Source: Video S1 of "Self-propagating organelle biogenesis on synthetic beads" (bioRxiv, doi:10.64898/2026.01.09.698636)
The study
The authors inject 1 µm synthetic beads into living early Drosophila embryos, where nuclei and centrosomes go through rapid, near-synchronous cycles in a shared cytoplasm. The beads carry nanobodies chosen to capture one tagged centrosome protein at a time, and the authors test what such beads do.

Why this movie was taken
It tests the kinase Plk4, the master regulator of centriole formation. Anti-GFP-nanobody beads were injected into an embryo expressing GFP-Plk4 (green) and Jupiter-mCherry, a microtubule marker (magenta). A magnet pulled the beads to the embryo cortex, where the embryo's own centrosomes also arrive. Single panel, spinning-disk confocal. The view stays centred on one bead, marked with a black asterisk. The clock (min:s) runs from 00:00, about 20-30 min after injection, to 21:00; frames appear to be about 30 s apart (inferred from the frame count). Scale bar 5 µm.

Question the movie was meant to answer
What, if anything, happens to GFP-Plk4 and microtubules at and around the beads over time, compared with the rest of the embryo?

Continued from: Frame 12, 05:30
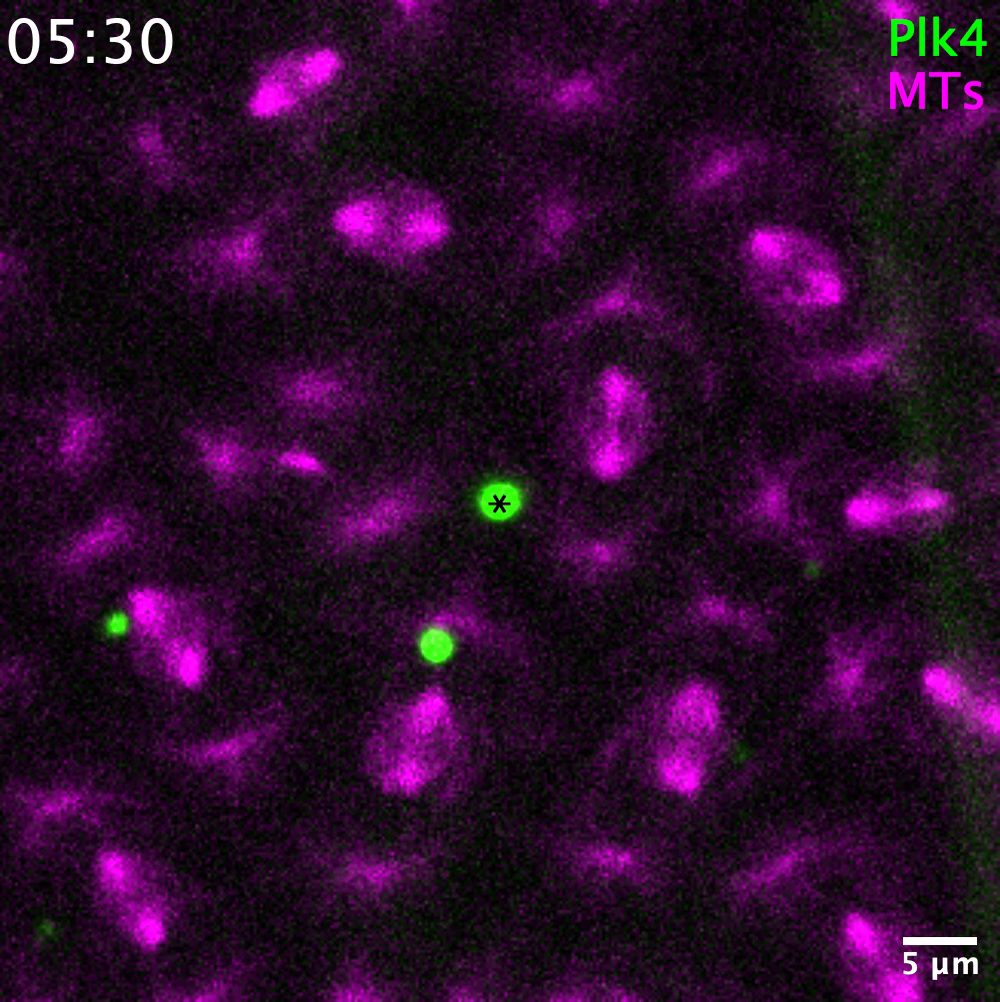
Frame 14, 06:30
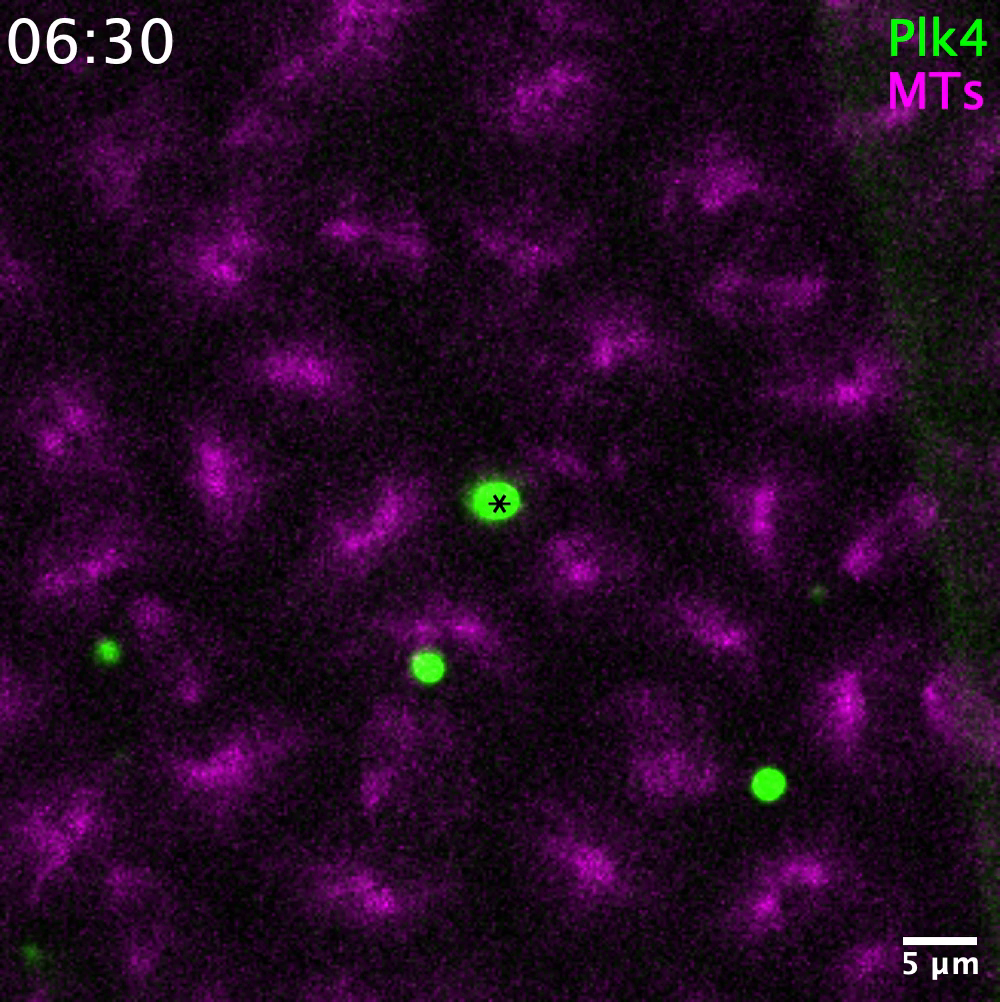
The embryo is leaving telophase for interphase, so microtubule organisation passes from spindles back to centrosomes. Central spindles lose Jupiter from their dense ends by 06:00, leaving mostly oval haze, and by 06:30 most are faint remnants. The short bundle of the three-poled spindle disappears earlier, by 06:00, suggesting a less stable midzone. As the spindles dissolve, daughter asters near the marked bead relax from about 17 to 15 µm apart. Many asters become denser, and a few show two foci, probably centrosomes beginning to separate for the next cycle.

The marked bead remains bare after a complete mitotic exit, so Plk4 loading has not yet been enough to organise detectable microtubules; its wider outline may be a second bead. Its neighbour still lies beside an aster not centred on it. The third bead is left aster-free as its central spindle dissolves and the gap widens, weakening tethering. A bare bead appears fully bright near a faint spot, more likely through arrival or focus than 30 s of Plk4 loading.

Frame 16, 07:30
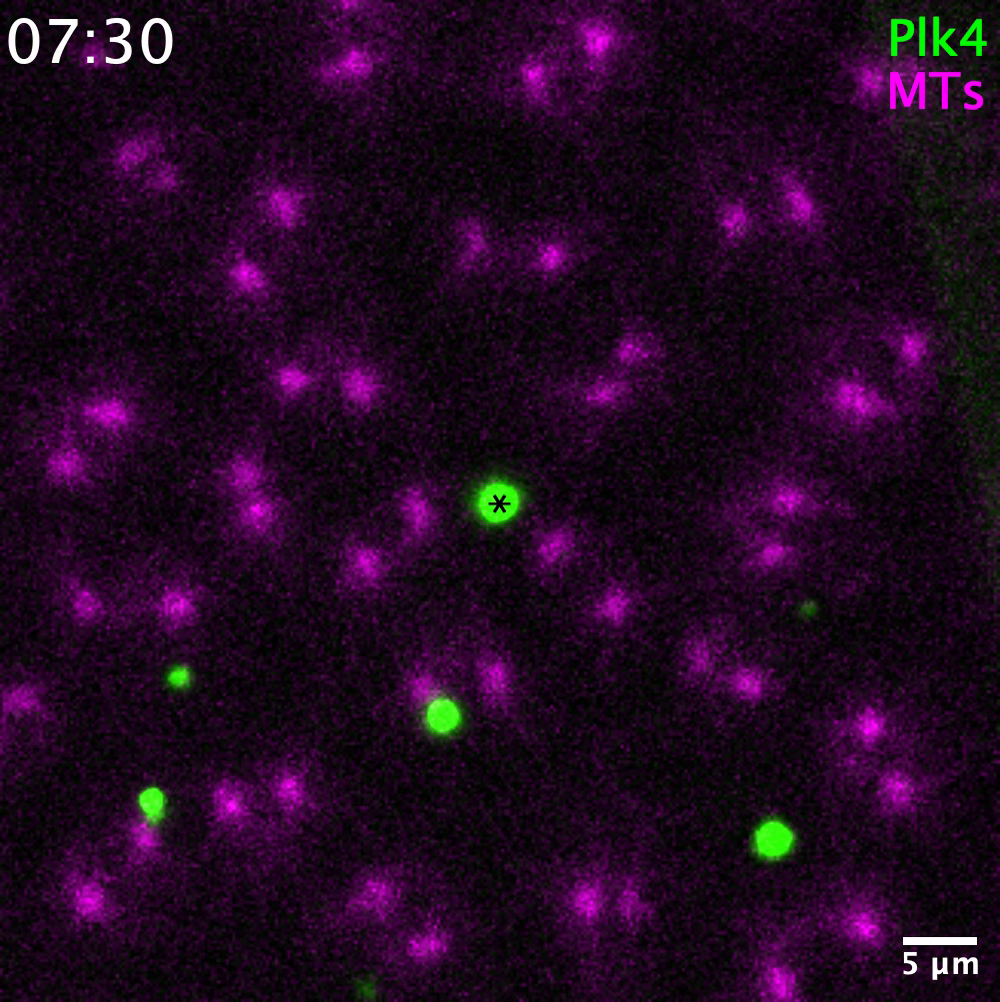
The embryo has entered the next interphase, and its centrosomes are separating almost together. The last central-spindle remnants are gone by 07:00, and most broad telophase asters resolve into two compact foci, supporting the earlier suspicion of early separation. Next to the marked bead, one aster becomes a pair about 3.5 µm apart at 07:00 and 5.5 µm at 07:30; other pairs lag at under 3 µm. In fly embryos, disengaged centrioles each keep their own pericentriolar material, and motors, including dynein at the nuclear envelope, move them apart, probably placing the poles of the next spindle.

The marked bead stays Plk4-loaded and bare; its rounder outline leaves a second bead uncertain. Its neighbour touches one aster, but that aster has a partner about 4.5 µm away, favouring an embryonic centrosome. A lower-left bead brightens from a faint spot within 30 s, probably through focus, beside an aster that was already visible and paired. The bright lower-right bead remains bare.

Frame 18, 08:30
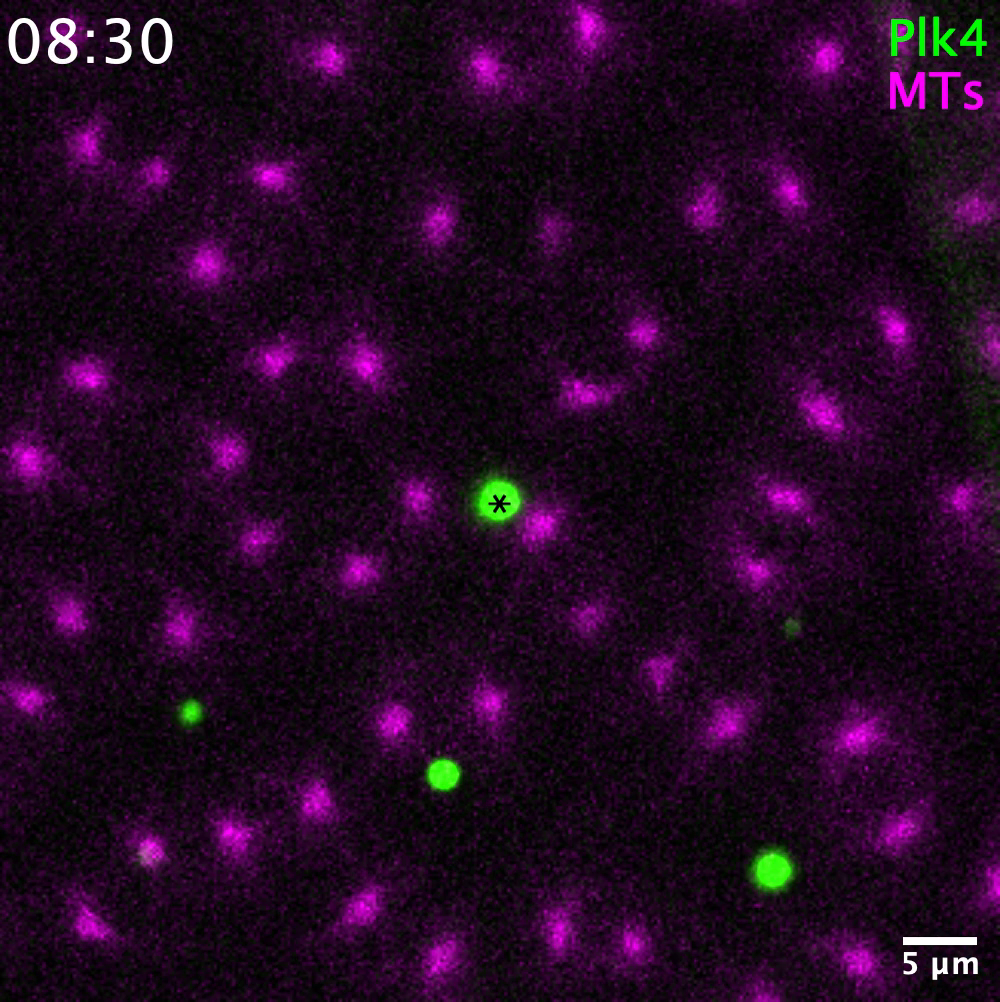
The embryo continues through interphase, and its centrosome pairs keep separating toward the poles of the next spindles. The lagging pairs catch up: several open from under 3 to 5-6 µm in one minute, while the pair beside the marked bead moves more slowly, from about 5.5 to 7 µm. This probably reflects motors pushing or pulling the asters around each nucleus, approaching a limit set by nuclear size. Many asters also look denser, consistent with renewed microtubule nucleation, although focus may contribute.

The neighbouring bead now provides a useful test: it moves from contact with an aster to nearly 5 µm away and carries no detectable microtubules with it, so that aster belonged to an embryonic centrosome. Conversely, an aster comes to about 3 µm from the marked bead's centre, but it is half of an existing pair. The marked and lower-right beads remain Plk4-loaded and bare. The lower-left bead dims sharply as it overlaps a paired aster, probably by leaving focus; attachment remains possible.

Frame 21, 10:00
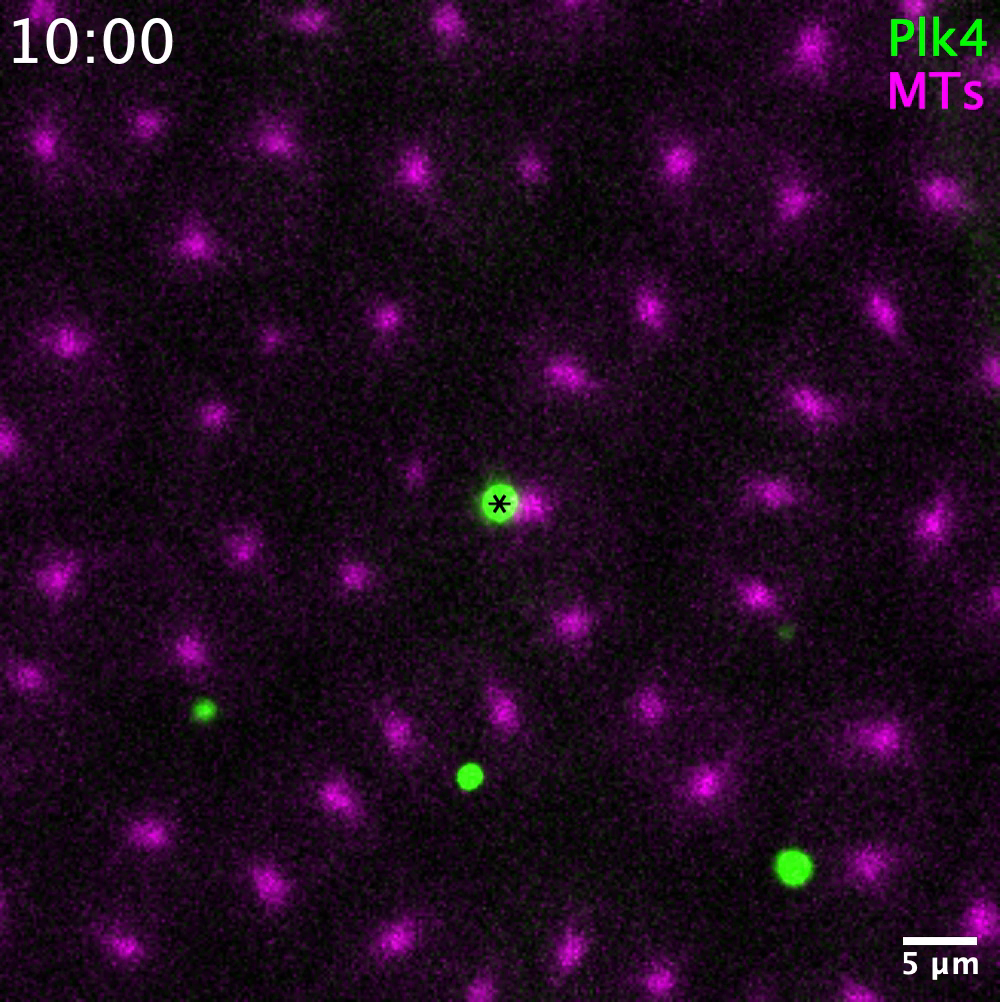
The embryo stays in interphase and finishes most of its centrosome separation. Many pairs open from about 5.5-6.5 to 7-9 µm, so poles now sit well apart with no spindles yet, probably on opposite sides of their unlabelled nuclei.

Left of the marked bead, six asters form three pairs that trace back to the three poles of the tripolar spindle. Between 08:30 and 09:30 the nucleus-sized Jupiter haze between these pairs falls from about twice the cytoplasmic level to near background, while neighbouring nuclei keep theirs. Two of the six asters lose about half their signal as their partners stay visible. These nuclei have therefore probably sunk below the focal plane while their centrosomes stayed nearer the cortex, which suggests nuclear fallout after the failed division rather than a global loss of microtubule nucleation.

At the marked bead, the aster already nearby comes from about 3.3 to 2-2.5 µm of its centre by 09:00, then stays there, touching one side. Its partner remains traceable, now about 8.4 µm away, so this is an embryonic centrosome meeting the bead rather than an aster the bead has made. Holding position for a minute could mean attachment, perhaps via captured Plk4, or only crowding.

The other visible Plk4-loaded beads remain bare. The lower-left bead disappears while its overlapping aster persists, consistent with the bead leaving focus and not organising that aster.

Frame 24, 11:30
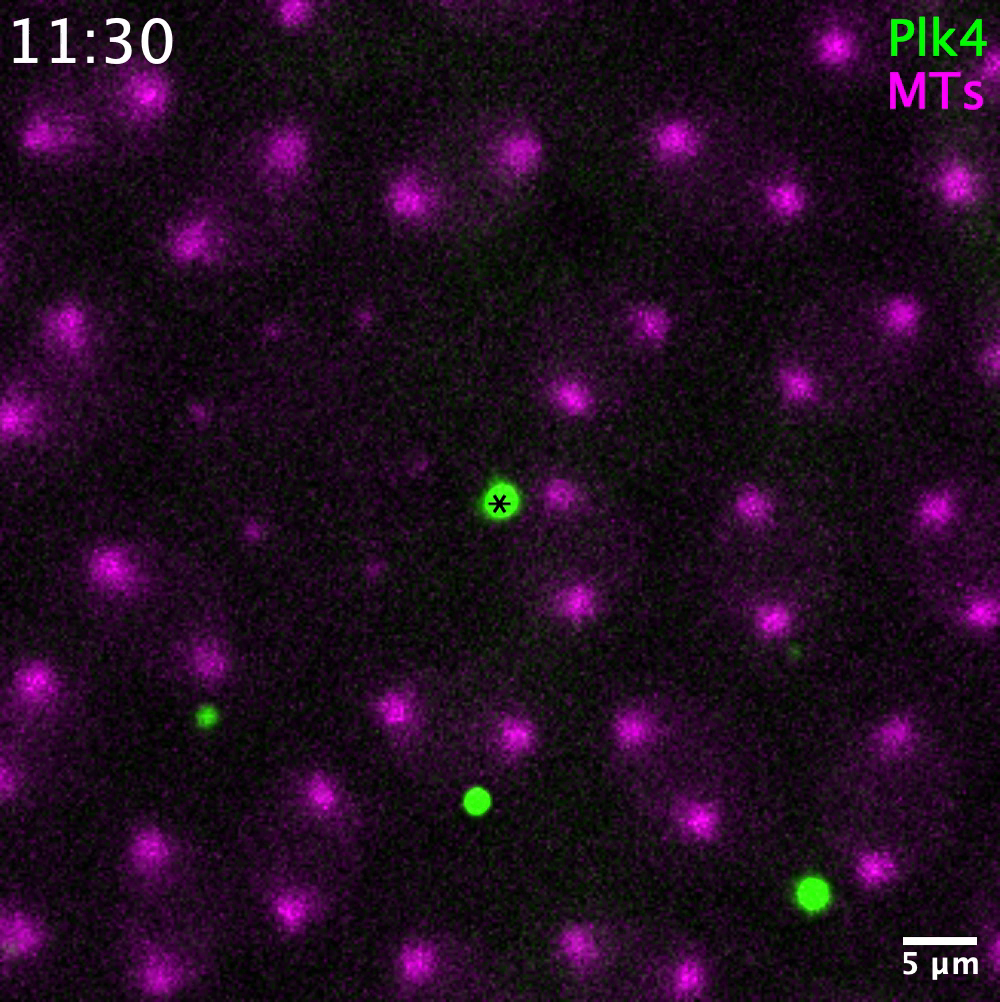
The embryo is entering another mitosis, repeating the order seen at 01:30-02:00 about 9.5 min earlier. Asters dim and shrink by 11:00 while the rounded Jupiter haze of most nuclear regions stays unchanged; by 11:30 most asters brighten and round up and the haze rises by about a fifth, without spindles yet. This repeat supports mitotic growth of pericentriolar material, with envelopes probably becoming permeable at the brightening step, rather than a focus shift.

The six foci left of the marked bead do not join this recovery; they persist as small, dim points, and the regions between them stay at background. As they descend from the tripolar spindle, I would favour sunken nuclei with weakened centrosomes. In fly embryos, DNA damage can inactivate centrosomes and send the nucleus into the yolk (PMC3154958), but damage is not reported here.

At the marked bead, the adjacent aster moves from about 2.3 to 4 µm away, staying paired with its partner and leaving no detectable microtubules behind. That favours transient crowding over stable attachment. The other beads also stay Plk4-loaded and bare.

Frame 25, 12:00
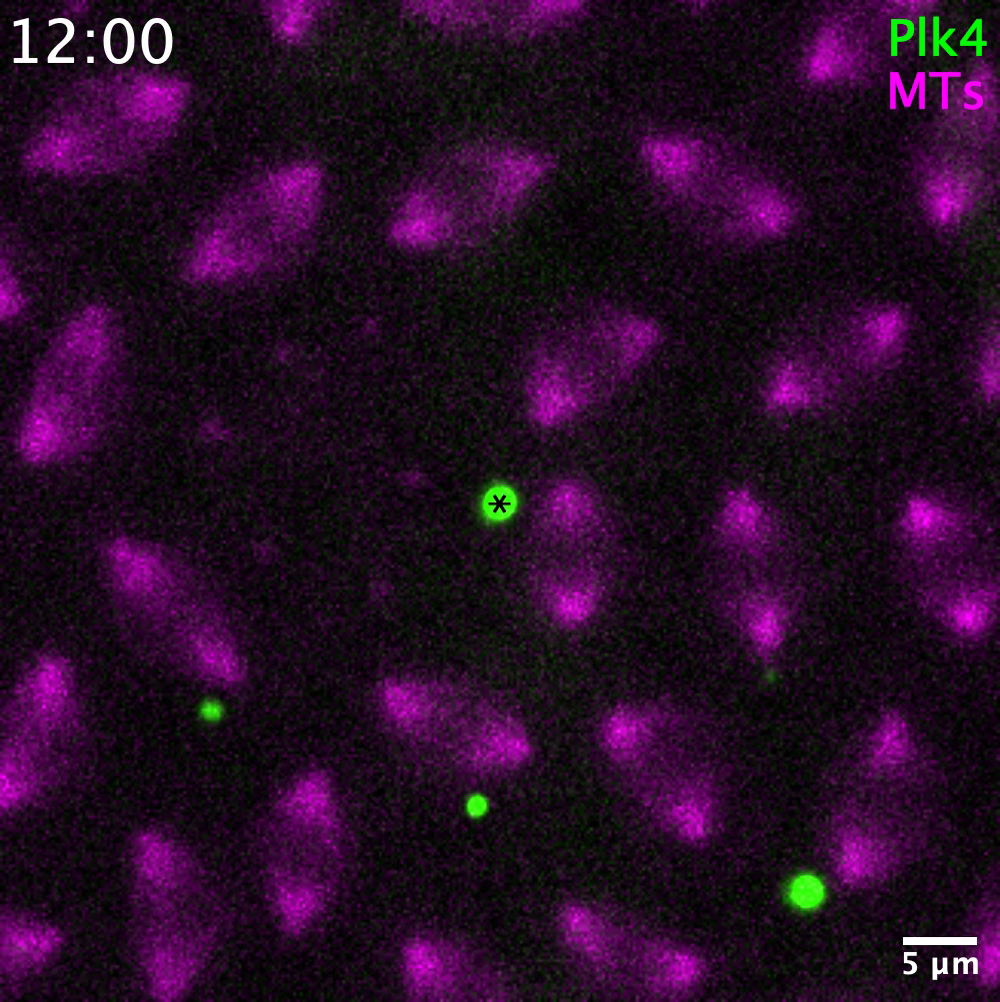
The embryo's nuclei have assembled spindles within 30 s of the mitotic brightening of their asters, so this step matches 02:30 about 9.5 min later. Jupiter-rich microtubules now fill the space between paired poles. Most spindles toward the left are already continuous, while most toward the right are still two bright poles with a dimmer middle, so left-side nuclei lead this entry slightly. Beside the marked bead, pole spacing barely changes (about 7 µm), so this is microtubule assembly around already separated centrosomes rather than pole elongation. This probably reflects early prometaphase.

The dim foci left of the marked bead build no spindles and become fainter and more diffuse, leaving a gap in the array. That favours nuclear fallout with weakened or sinking centrosomes over simple tilting. All six trace back to the three poles of the failed tripolar spindle, each of which split in two.

The marked bead stays Plk4-loaded but bare about 4.7 µm from a pole. The other visible beads also lack asters, so a second mitotic entry has not triggered detectable microtubule organisation.

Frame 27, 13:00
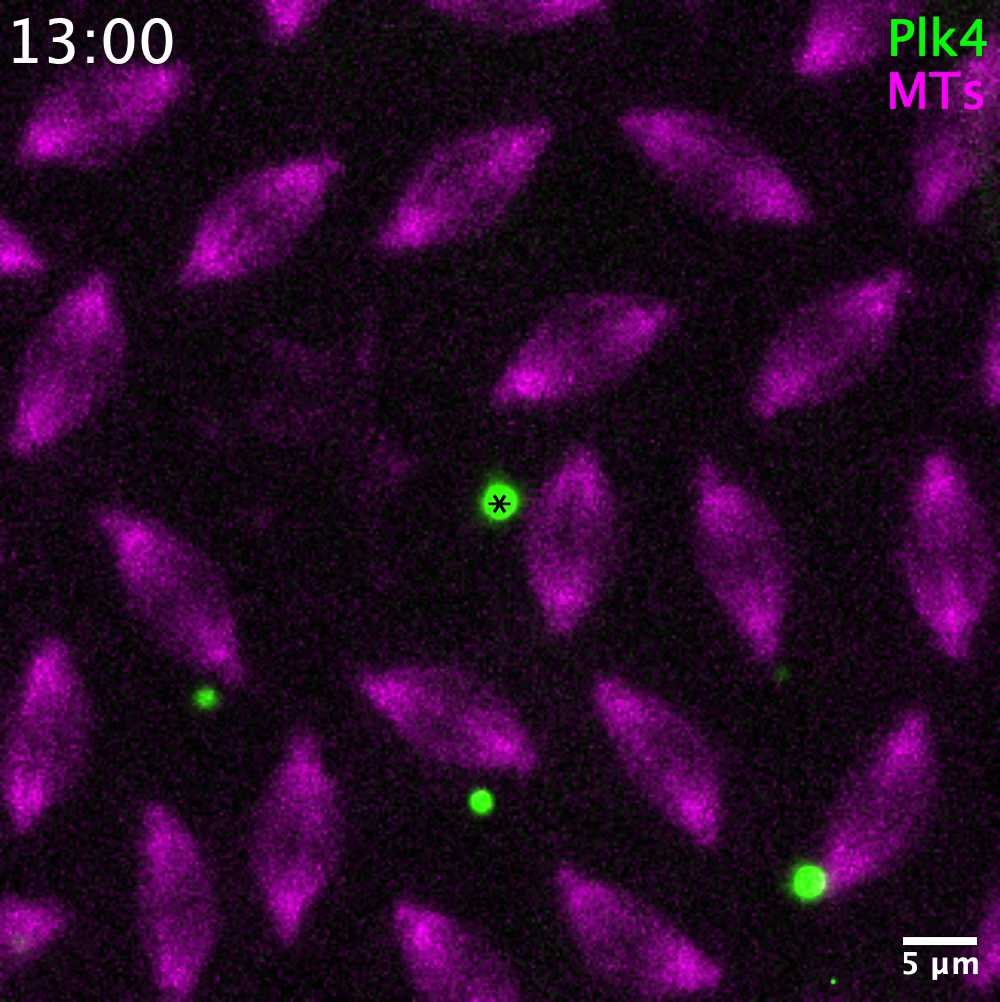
The spindles are consolidating from prometaphase towards metaphase, as they did around 03:00. Jupiter-rich microtubules fill the dim middles by 12:30, and by 13:00 two broad poles and a body have become a continuous, tapered spindle. The spindle beside the marked bead lengthens steadily, from about 10 to 12.5 µm tip to tip, and others gain similarly. Motors probably slide and focus microtubules while kinetochores capture and bundle them; chromosomes are unlabelled.

In the gap left of the marked bead, the dim foci fade almost to background, and a faint, wispy Jupiter haze appears among them, with no spindle in this plane. This could be disorganised microtubules around fallen nuclei, or spindles deeper in the embryo.

The lower-right bead now meets a spindle pole that was about 4 µm away, mostly because the spindle extends towards it. That pole existed already, so the contact is no evidence of bead-made microtubules. The marked bead and the others keep their Plk4 without detectable asters.

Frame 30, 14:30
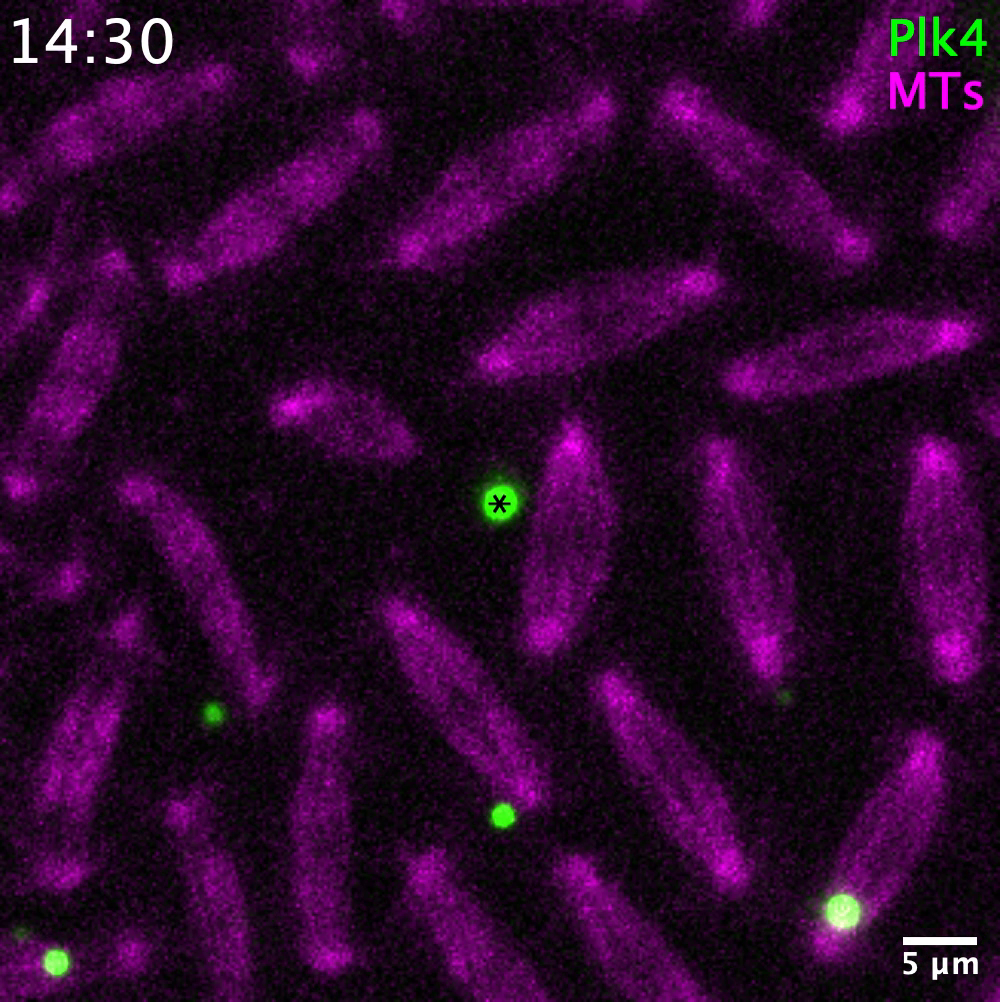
The embryo has gone from metaphase into anaphase, about 10 min after the previous onset. Spindles change little in length until 14:00, then elongate abruptly: one above the marked bead goes from about 14 to 18 µm in 30 s, probably as cyclin B destruction releases anaphase B sliding. Nuclei at the left edge lead, already showing asters separated from central spindles by Jupiter-poor gaps, so anaphase probably sweeps across as a wave.

In the gap, the wispy haze becomes a short spindle (about 10 µm), with one pole much brighter. I would therefore soften my fallout reading: at least one probably abnormal nucleus still builds a late or deep spindle, perhaps coming into focus.

The marked bead stays Plk4-loaded and bare. The lower-right bead now overlaps Jupiter signal, but the existing pole extends about 2 µm beyond it, so spindle overlap explains this without excluding microtubule capture. A bead on a late-anaphase spindle at lower left is equally ambiguous.

